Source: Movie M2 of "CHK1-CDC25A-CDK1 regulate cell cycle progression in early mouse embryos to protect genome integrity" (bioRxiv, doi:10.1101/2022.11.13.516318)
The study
The authors remove the kinase CHK1 from growing mouse oocytes (Chk1 floxed, Zp3-Cre), mate these females with wild-type males, and test what maternal CHK1 does in the first divisions of the embryo.

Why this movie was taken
To follow cell cycle phases in living embryos. Zygotes were injected with cRNAs and filmed by light-sheet microscopy, 3 µm sections, every 10 min. Rows: Chk1 WT (control), Chk1 mKO class I and Chk1 mKO class II (two groups of embryos lacking maternal Chk1). Left, gray: mCDT1-EYFP, a modified Fucci(CA) sensor, degraded in S phase, present again in G2, and spread into the cytoplasm after nuclear envelope breakdown. Middle, magenta: H2B-mCherry, chromosomes. Right: apparently transmitted light (unlabelled). The clock gives time after hCG injection (h:min:s), 26:40 to 66:10. H2B-mCherry contrast was adjusted automatically. Scale bar probably 20 µm, as in Fig. 2B.

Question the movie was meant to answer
How do the timing and length of the cell cycle phases, especially at the 2-cell stage, compare between embryos with and without maternal CHK1?

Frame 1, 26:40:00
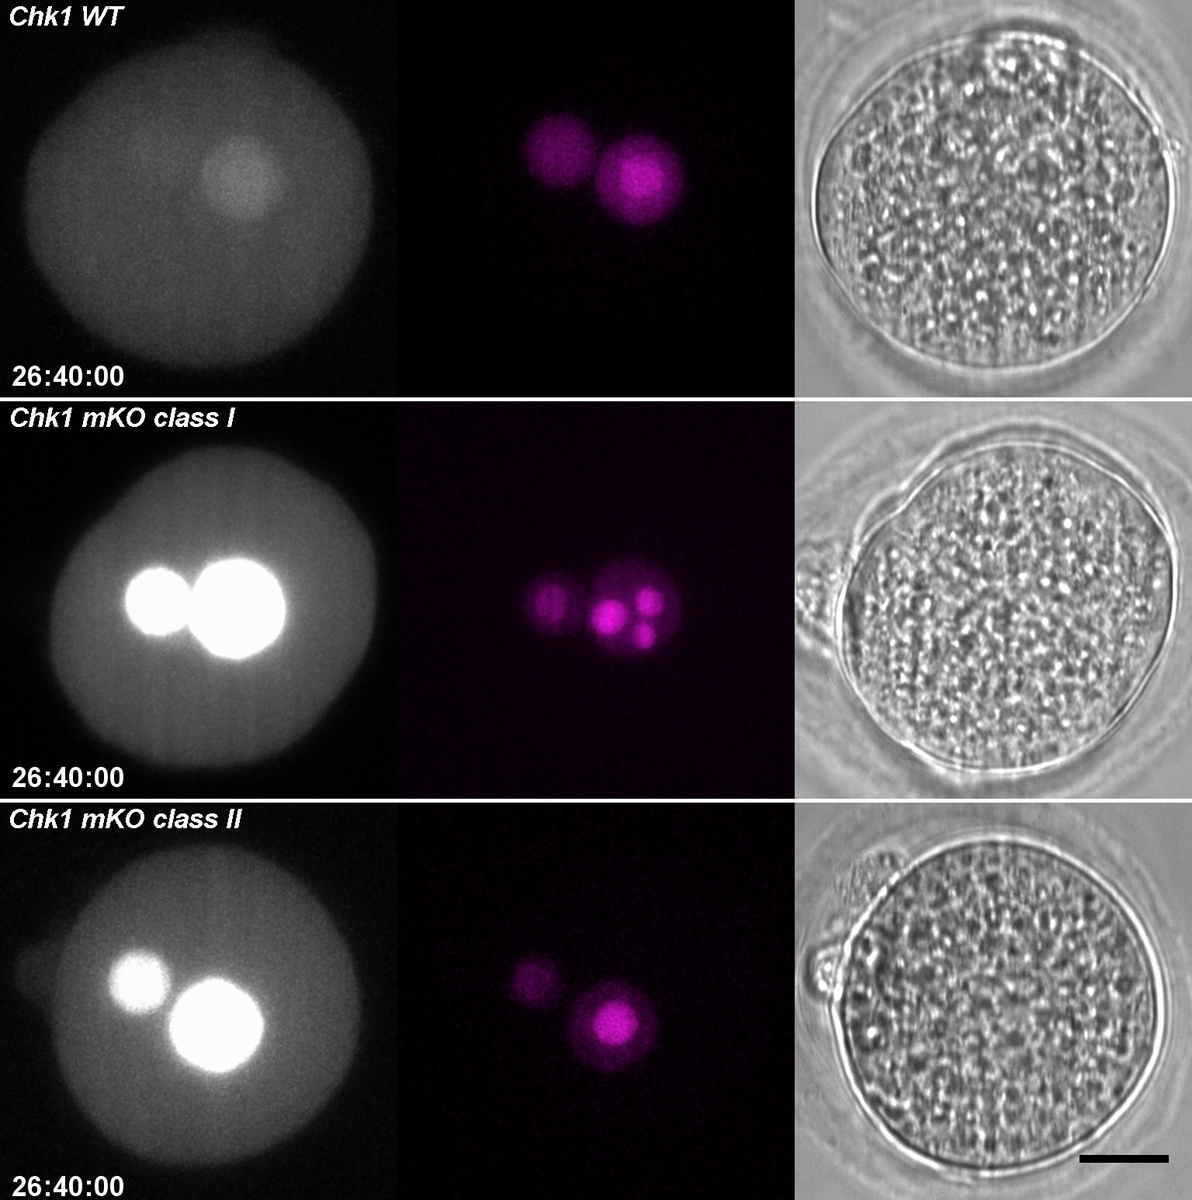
Each row is a one-cell mouse embryo in which the maternal and paternal genomes still occupy separate pronuclei. Each genome replicates in its own pronucleus, then both envelopes break down and the chromosomes meet on the first mitotic spindle. These early cycles run mainly on proteins and RNA stored in the egg, so deleting Chk1 in the oocyte removes the maternal supply. In other cells, CHK1 acts downstream of ATR to restrain CDC25 phosphatases, keeping CDK1 inactive until replication is complete. The experiment asks whether embryos need that brake to time S phase, G2 and mitotic entry.

All three zygotes are in interphase: H2B-mCherry fills two intact, closely apposed pronuclei of unequal size, the larger probably paternal. Brighter H2B bodies inside several of them are probably nucleolus precursor bodies, which can take up excess histone, rather than condensing chromosomes. Both mKO zygotes hold abundant mCDT1-EYFP in their pronuclei, consistent at this age with G2. The control's sensor is faint in one pronucleus and barely detectable in the other, suggesting it is finishing S phase or just leaving it. The mutants may therefore be ahead, but differences in injected cRNA dose or translation could contribute, so the order of coming transitions is the better test.

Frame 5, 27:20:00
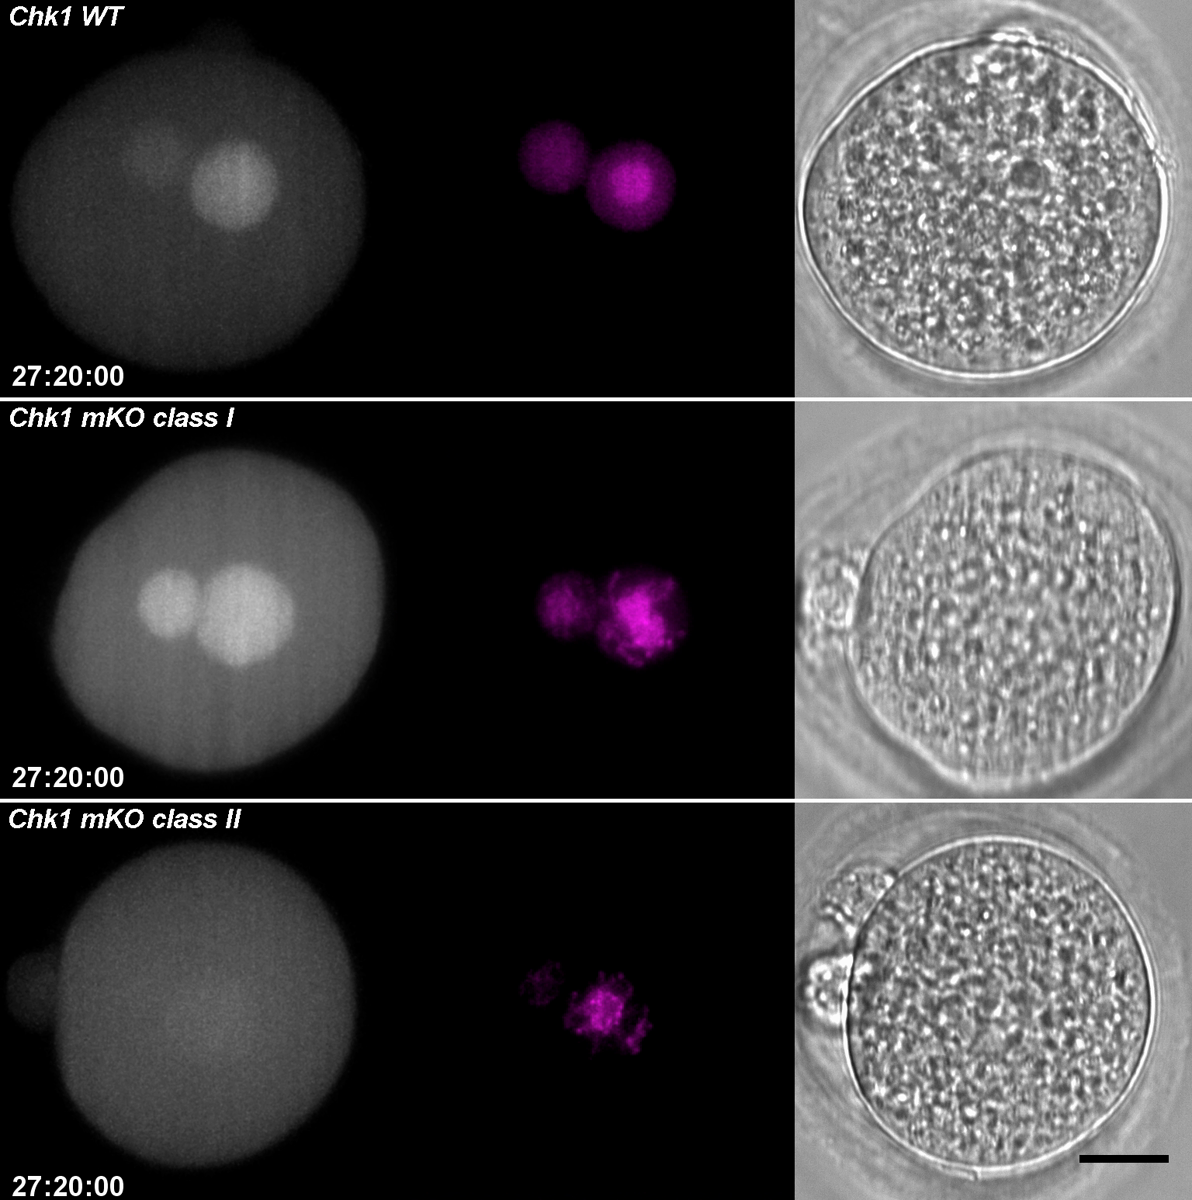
Both embryos lacking maternal CHK1 are entering their first mitosis, while the control is only moving into G2. In class II, H2B-mCherry becomes clumped chromatin by 27:10. By 27:20 the pronuclear sensor has dispersed and condensed chromosomes lie in separate groups, so the envelopes have broken down before the parental genomes have joined. Class I is about one step behind: its chromatin is condensing into threads, and the sensor has fallen in both pronuclei while rising in the cytoplasm. The pronuclei keep their outlines, so their envelopes are probably becoming leaky as CDK1 dismantles nuclear pores. Their round H2B bodies are merging into or giving way to condensing chromatin, as expected if nucleolus precursor bodies are dissolving.

The control's sensor rises slowly in both pronuclei, unequally, and its chromatin stays smooth, fitting late replication or early G2. This order supports the mutants being ahead independently of sensor dose, though differing fertilisation times could also contribute.

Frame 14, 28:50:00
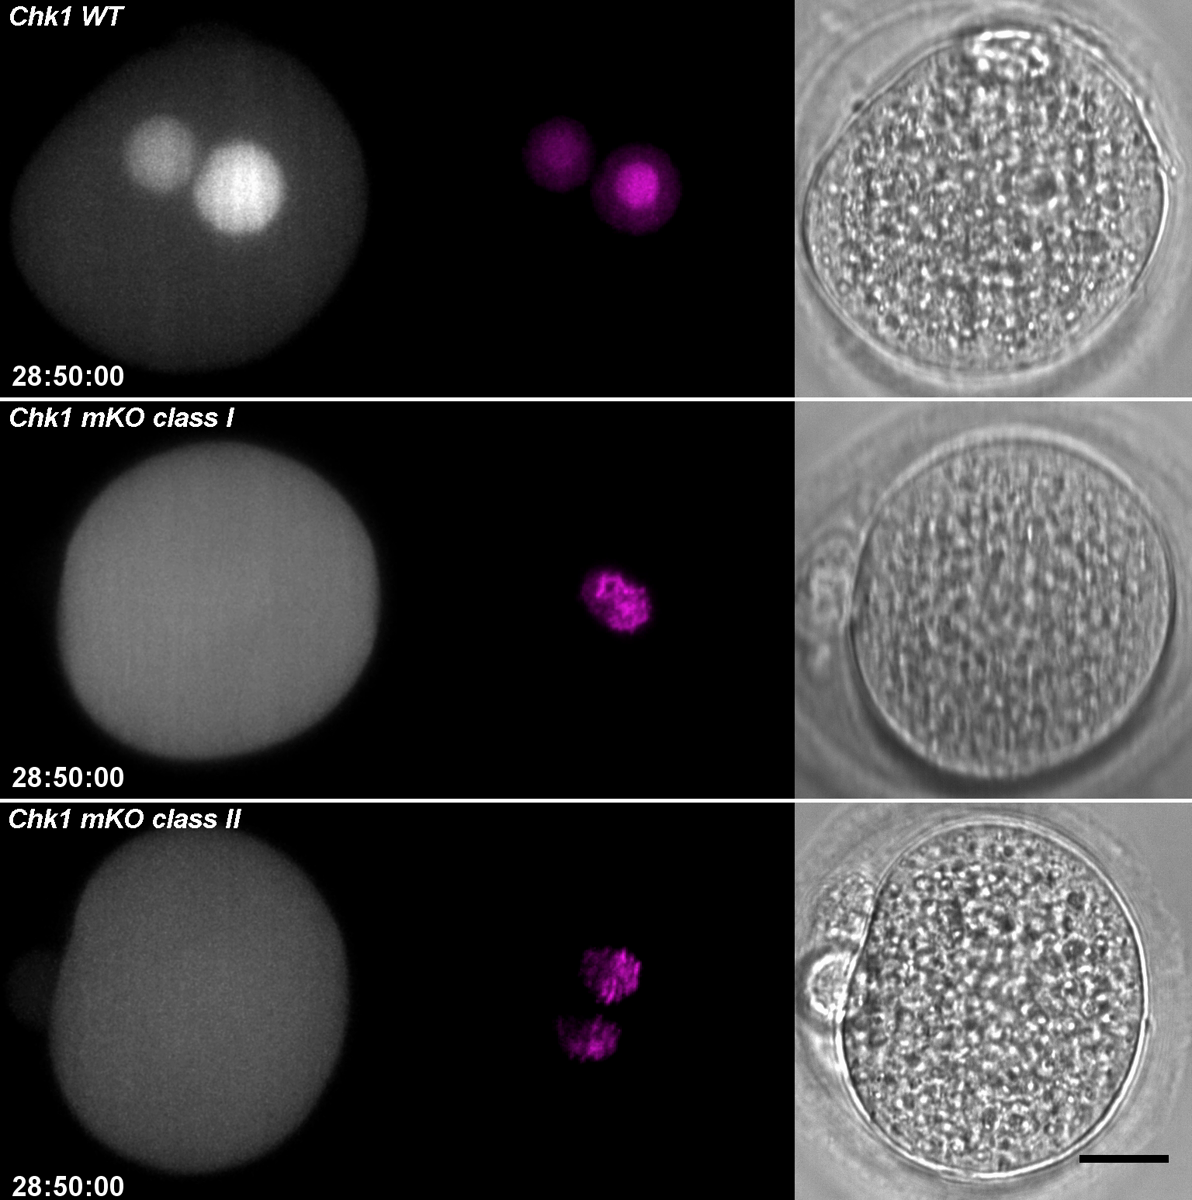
The class II embryo completes chromosome alignment and enters anaphase, class I is close to that point, and the control is still in G2. In class II, the separate chromosome groups have gathered by 27:40, and after about an hour as one mass they split between 28:40 and 28:50 into two sets with parallel arms. Envelope breakdown to anaphase therefore takes roughly 90 minutes. The abrupt split implies that the APC/C has been activated and cohesin cleaved; no furrow has formed yet.

Class I loses its pronuclear sensor by 27:30, only about ten minutes after class II, while its two chromosome groups are still apart. They join by 27:50, probably as microtubules draw both genomes into a common spindle, and form a plate-like band by 28:30-28:40 before rounding into a compact mass at 28:50. This may be a metaphase plate seen obliquely, or early anaphase along the viewing axis.

The control's mCDT1-EYFP climbs steadily in both pronuclei, now clearly in the smaller one too. With smooth chromatin, this supports G2 with CDK1 still restrained, so the mutants' lead persists.

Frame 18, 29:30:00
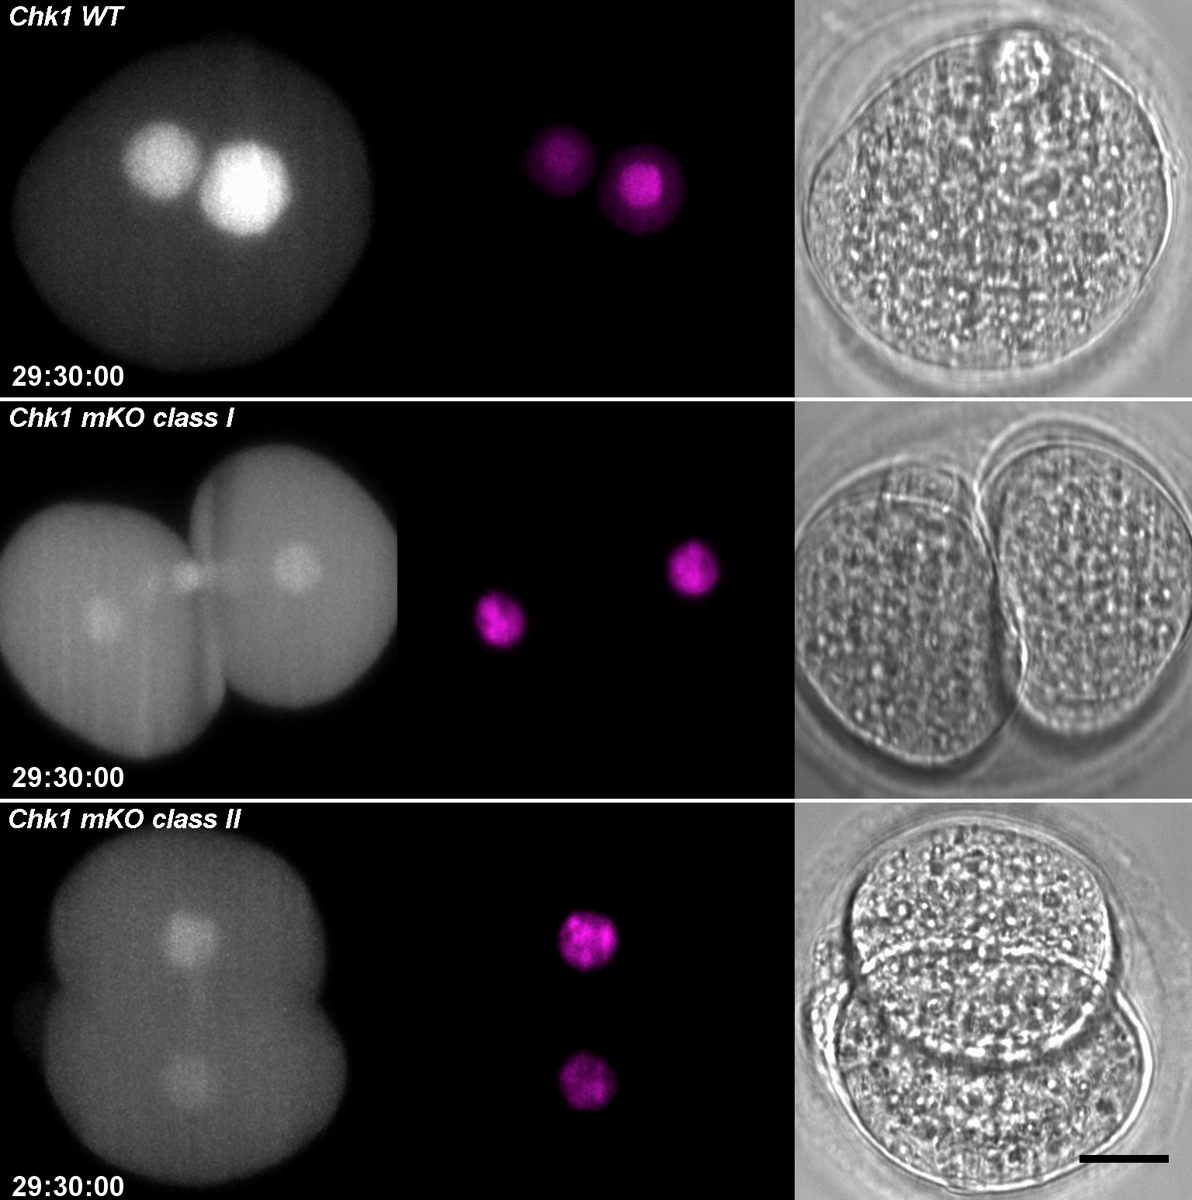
Both embryos lacking maternal CHK1 finish their first division and enter the 2-cell stage, while the control zygote remains in G2. Class I separates its chromosomes by 29:00, so its compact mass at 28:50 was most likely metaphase. Its envelope-breakdown-to-anaphase time, about 90 minutes, matches class II's: the mutants entered mitosis early, but their mitoses look similar in length.

Furrows split class II by 29:00 and class I by 29:10, as the chromosomes compact at opposite ends. In class I, mCDT1-EYFP marks a broad band between the daughters that narrows to a spot by 29:30, as the furrow squeezes the central spindle into a midbody. The sensor is probably enriched there because bundled microtubules exclude organelles.

By 29:30 H2B-mCherry fills rounder, decondensing nuclei and the sensor collects inside them, so rebuilt envelopes are importing again. This is G1; the sensor's next loss should mark S phase.

The control's pronuclear sensor still rises over uncondensed chromatin.

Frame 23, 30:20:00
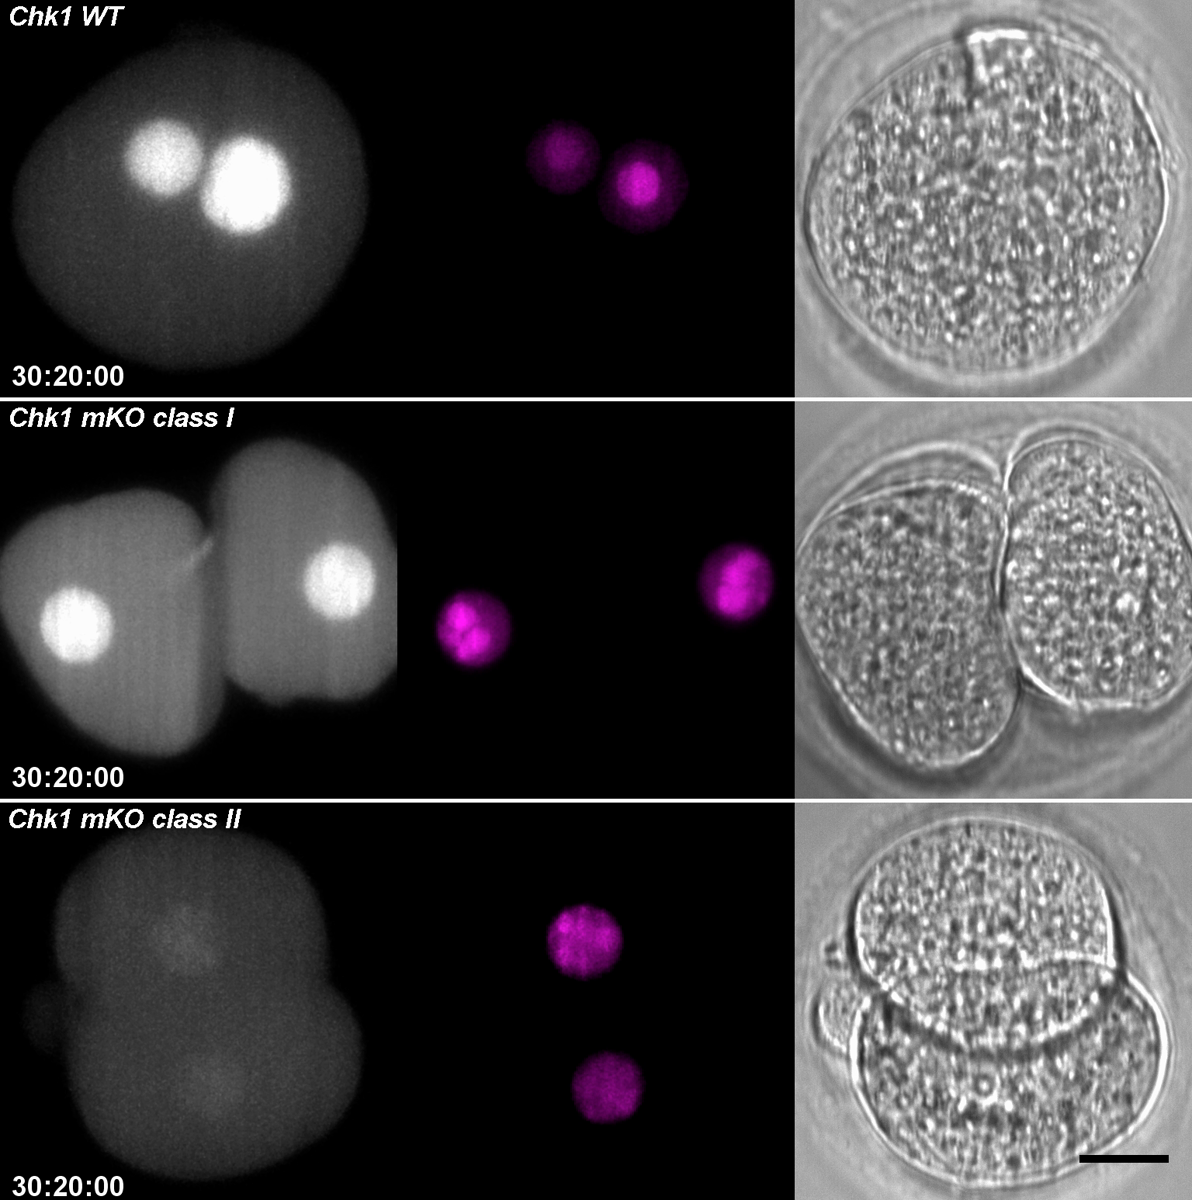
Both embryos lacking maternal CHK1 complete a short G1, and class II enters the second S phase. In class II, envelope rebuilding and import load mCDT1-EYFP into both nuclei until about 29:50-30:00. The sensor then falls sharply at 30:10 and is almost gone by 30:20, in both sister blastomeres at once. In other cells, this Cdt1 fragment binds PCNA on replicating DNA and is ubiquitinated by CRL4-Cdt2, so its abrupt loss reports origin firing. The cytoplasmic pool dims too, probably because import feeds nuclear degradation. G1 thus ends about 80 minutes after anaphase.

Class I trails slightly: its nuclear sensor stays very bright through 30:10 and drops modestly at 30:20, probably the start of S phase. Its nuclei have swollen, with H2B-mCherry in rounded clumps that may be re-forming nucleolus precursor bodies, and the midbody still lingers between the sisters.

The control zygote remains in G2, its sensor high and its pronuclei intact.

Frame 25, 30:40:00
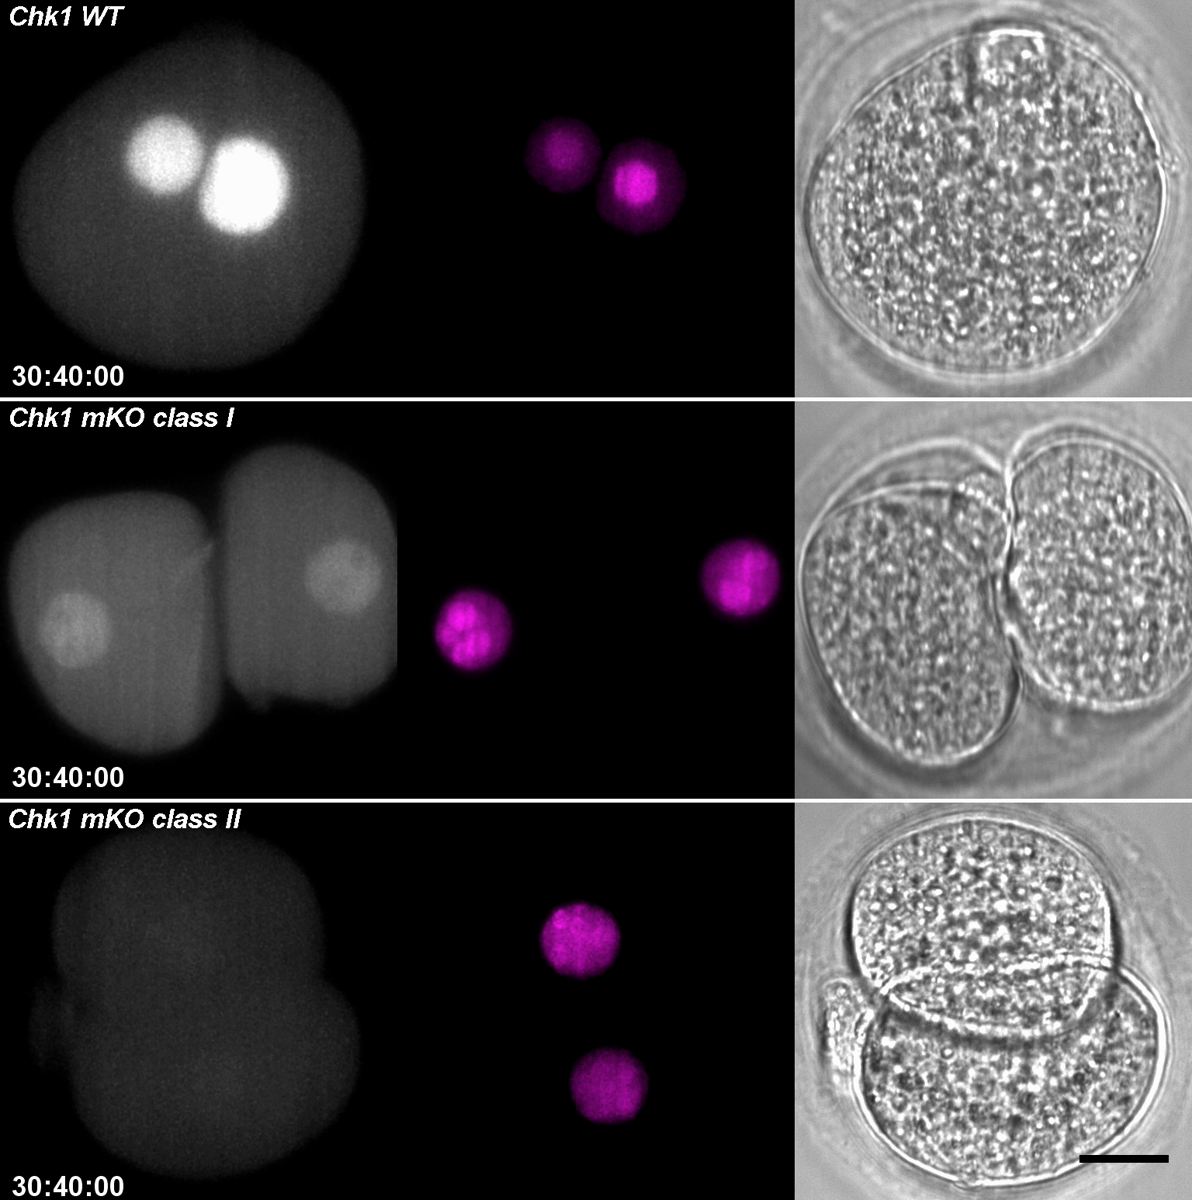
Class I has now followed class II into the second S phase, which confirms that the modest drop at 30:20 was its start. mCDT1-EYFP falls steeply in both sister nuclei by 30:30 and by 30:40 stands only a little above the cytoplasm. The sisters lose it together, as expected of cells that inherited the same cytoplasm and left mitosis together. G1 therefore lasts roughly 80-90 minutes in class I, much as in class II, so this step does not yet separate the two mutant classes.

Class I clears its sensor less completely than class II did, probably because its larger cytoplasmic pool keeps supplying the nuclei. That pool is also dimming, which fits import followed by degradation at replicating DNA. In class II the nuclei no longer stand out from the cytoplasm, so destruction is keeping pace with any new synthesis and replication is probably continuing.

The control zygote stays in G2, with a high sensor and intact pronuclei.

